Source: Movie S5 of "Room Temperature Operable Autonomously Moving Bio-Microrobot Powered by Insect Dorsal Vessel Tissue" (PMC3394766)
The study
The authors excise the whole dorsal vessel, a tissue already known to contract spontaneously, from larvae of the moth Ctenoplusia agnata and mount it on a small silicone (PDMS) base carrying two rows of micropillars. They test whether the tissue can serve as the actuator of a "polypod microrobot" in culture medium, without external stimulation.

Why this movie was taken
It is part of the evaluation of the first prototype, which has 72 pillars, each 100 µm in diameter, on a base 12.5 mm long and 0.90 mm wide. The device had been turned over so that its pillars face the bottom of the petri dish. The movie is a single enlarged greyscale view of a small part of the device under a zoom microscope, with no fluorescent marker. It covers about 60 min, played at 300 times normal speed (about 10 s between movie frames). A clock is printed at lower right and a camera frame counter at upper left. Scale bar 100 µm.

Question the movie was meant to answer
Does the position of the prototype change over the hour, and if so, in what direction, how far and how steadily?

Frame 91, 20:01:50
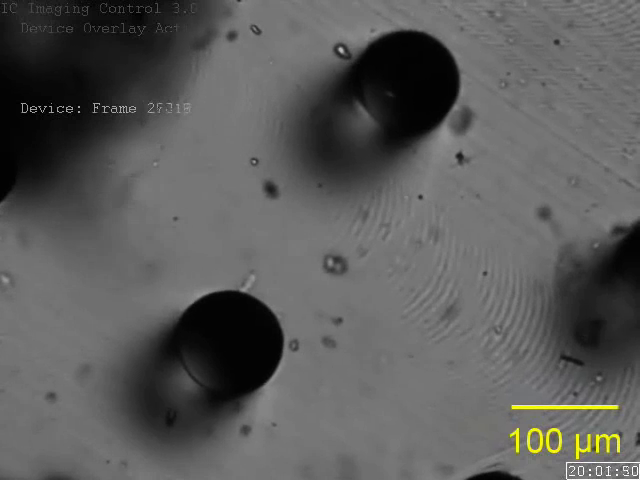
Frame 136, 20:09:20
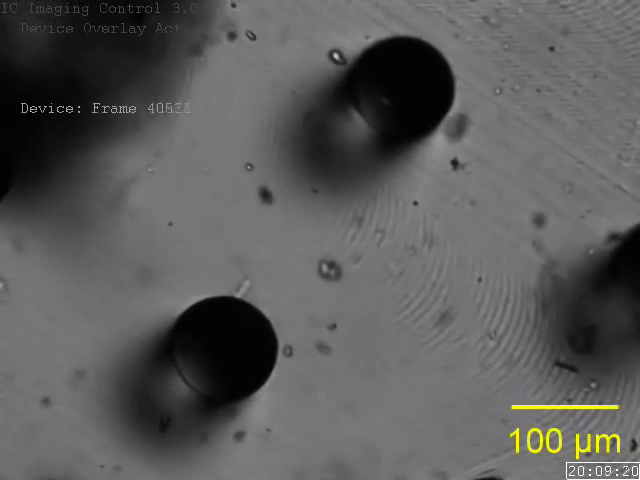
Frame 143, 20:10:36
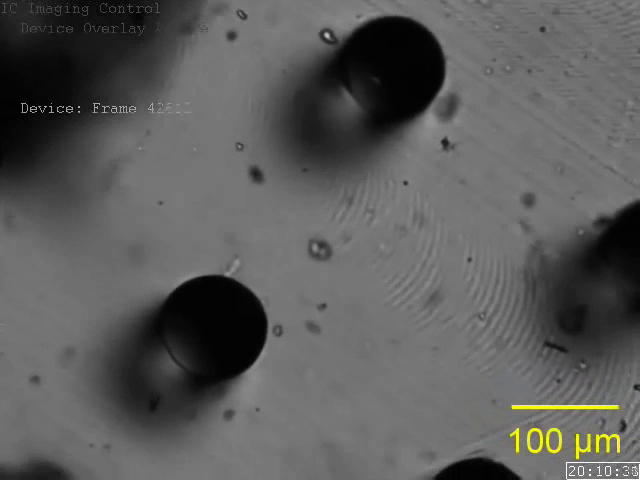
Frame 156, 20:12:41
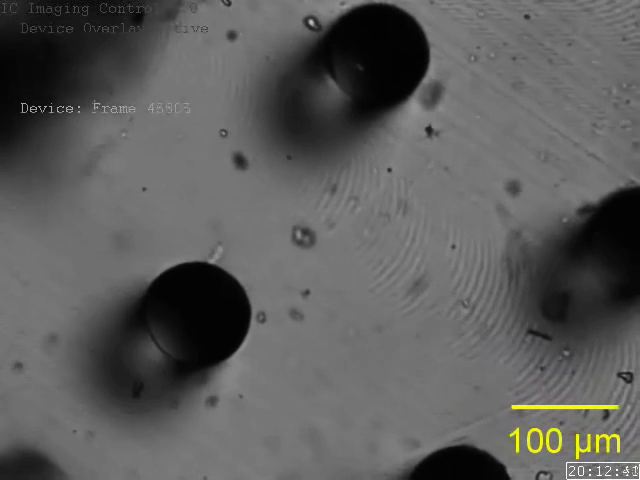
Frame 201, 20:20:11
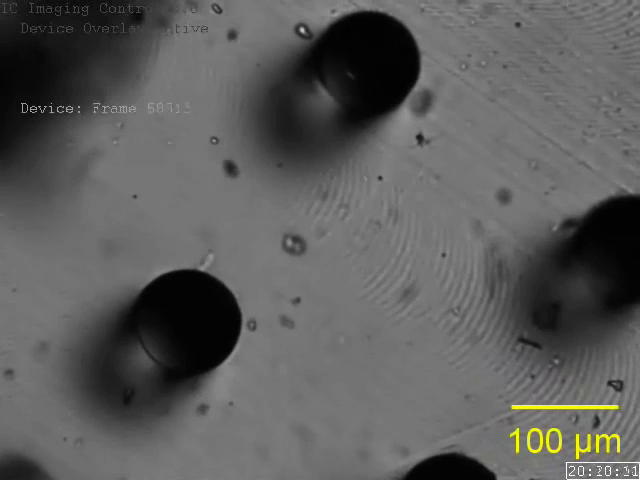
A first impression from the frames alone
The fast run lasts a minute or more, too long for a simple stick-slip release and more like a bout of stronger or faster heart activity. The largest run carries the feet roughly 40 µm forward, with a fast phase of about 90 s at 0.4-0.5 µm/s spread over many frames and a slow tail. The earlier jump (about frames 23-31) also lasts some 80 s. A stuck elastic foot that breaks free should jump within one 10 s frame and then stop. A sustained run needs either many beats that each gain a little while grip is low, or a period when the muscle beats faster, harder or in a different wave direction. Insect hearts are known to change rate, pause and in some species reverse their wave direction, so bursts and stalls may record the heart's own changes of mode and not only foot friction. Which of the two sets the pace is inference, because no beat is resolved.

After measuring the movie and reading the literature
Heart-driven crawler moves in two minute-long slides
In one hour-long movie, a silicone crawler driven by a caterpillar heart made over a third of its forward progress in two slides of 80-90 seconds; they are sums of many small steps, but whether the feet lost grip or the heart beat differently was not settled.

What sets the pace of the runs could not be decided: the needed test, beat-by-beat rate, stroke and wave direction through a stall and a run, is impossible at 10 s per frame. What can be said rests on two runs of one device.

The fast run is real. Between frames 138 and 146 (80 s) the feet go 29 µm forward and 16 µm right at 0.38-0.59 µm/s. Frames 23-32 add 17 µm. These 2 runs take 5% of the hour and give 38% of the forward gain; otherwise the device creeps at 0.01-0.03 µm/s. The clock is regular and a fixed speck excludes an image shift, though not a stage movement.

The reader's first claim, that the run is not one elastic release, holds for run 2. It builds up over several frames, and the paper's one-frame-per-second trajectory draws it as a zigzag of many steps.

The second claim, that the heart changed, is not established. It is not needed: the paper's trace shows strokes of roughly 1-1.7 µm that are mostly undone by back-slip, and at 0.78 Hz keeping about 0.5 µm per beat gives the speed (inference). Out-of-focus tissue flickers with foot jitter at zero lag, so beats are sampled. By that index run 2 resembles the stall before it, 3/9 against 9/37 contracted-looking frames (p=0.68).

Several measurements lean the other way. Tissue variability sits at the 89th percentile in both runs, and run 1 follows a quieter stretch. Sideways jitter is higher in both runs than in the other windows, without a speed-matched null. The heart reading therefore stays open.

Geometry favours grip without proving it. Both runs yaw the same way with a similar lever, and both throw the device rightward; run 2 undoes a leftward drift, but no reset follows it. The pure-rotation pivot lies outside the device, so this is a slide plus a yaw, not a swing about one foot.

The nearest paper is the source itself: Fig. 3d plots the runs and the text says the device floats and slides, but does not time or discuss them. Muscle walkers are also reported to walk less consistently when foot contact changes. S6 is too short to test for bursts. I put lost grip at about 62% and a change of heart activity at about 23%. Real-time beat counts would decide.

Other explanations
(A) Change in heart activity (faster, stronger or other wave direction), about 23%. For: the nominally high tissue variability in both runs, the quiet tissue before run 1, the raised sideways jitter in both runs, and forward jitter that rises after run 1 (0.19 to 0.44 µm). The tissue can beat at more than one rate (Fig. 1). Against: no detectable stall-to-run-2 difference (p=0.68); across 20 windows outside the runs forward gain follows neither jitter nor tissue amplitude (rho -0.09, 0.03); an ordinary stroke suffices. A pure rate or wave-direction change was not testable.
(B) Passive release of stored strain, slowed by drag, as sole cause, about 8%. For: lateral reset and yaw. Against: gradual build-up, near-constant speed, stepwise path. It may supply the sideways part.
(C) Dish, stage or medium disturbance, about 6%. For: the only fixed speck may be in the optics; the paper says the device floats and slides. Against: smooth 80-90 s course, forward in 2 of 2 runs, with similar yaw lever.
(D) Tracking, clock or splice artefact, <1%: three features agree, the clock is regular, and the paper's own trajectory shows the runs.

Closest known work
NEAREST, opened: PMC3394766 (source). Same movie, plots the runs, and explains motion by front/back friction difference plus sliding. Left as new: only the timing of the two runs, their share of progress, the yaw and the lateral reset.
PMC9417571 (light-controlled muscle walkers; passages read): excess passive force changes foot angle and friction, giving slower, less consistent walking. Same: foot contact governs regularity. Differs: stimulated skeletal muscle; no minute-long runs in the passages read.
PMC2944847 (mosquito heart; passages read): heartbeat reversals, cited also for Lepidoptera; periods average 3.96 and 2.30 s. Mode switching exists, but in intact mosquitoes and on a shorter scale.
PMC10556047 (mesoscale stick-slip; not opened, search abstract only): intermittent slip of multi-contact interfaces, no muscle.

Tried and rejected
Clock or splice fault: regular 10 s steps. Tracker error: three features agree. Image shift: fixed speck. Jitter or tissue amplitude as predictor of forward gain: none in 20 windows outside the runs. Larger forward stroke in the runs: quadratic residual 0.64-0.70 µm against null median 0.52, 95th percentile 0.83, so upper half but within the null. Sideways residual in run 2 (1.32 µm) and run 1 (0.63 µm): no null computed, left open. A swing about one stuck foot: pivot falls outside the device. Movie S1 tracking failed to recover the beats of Fig. 1b and was not used. Low jitter in frames 186-215 may be beat aliasing and was not interpreted. Searches for larval lepidopteran heart bouts found nothing usable, so absence from print is not shown.

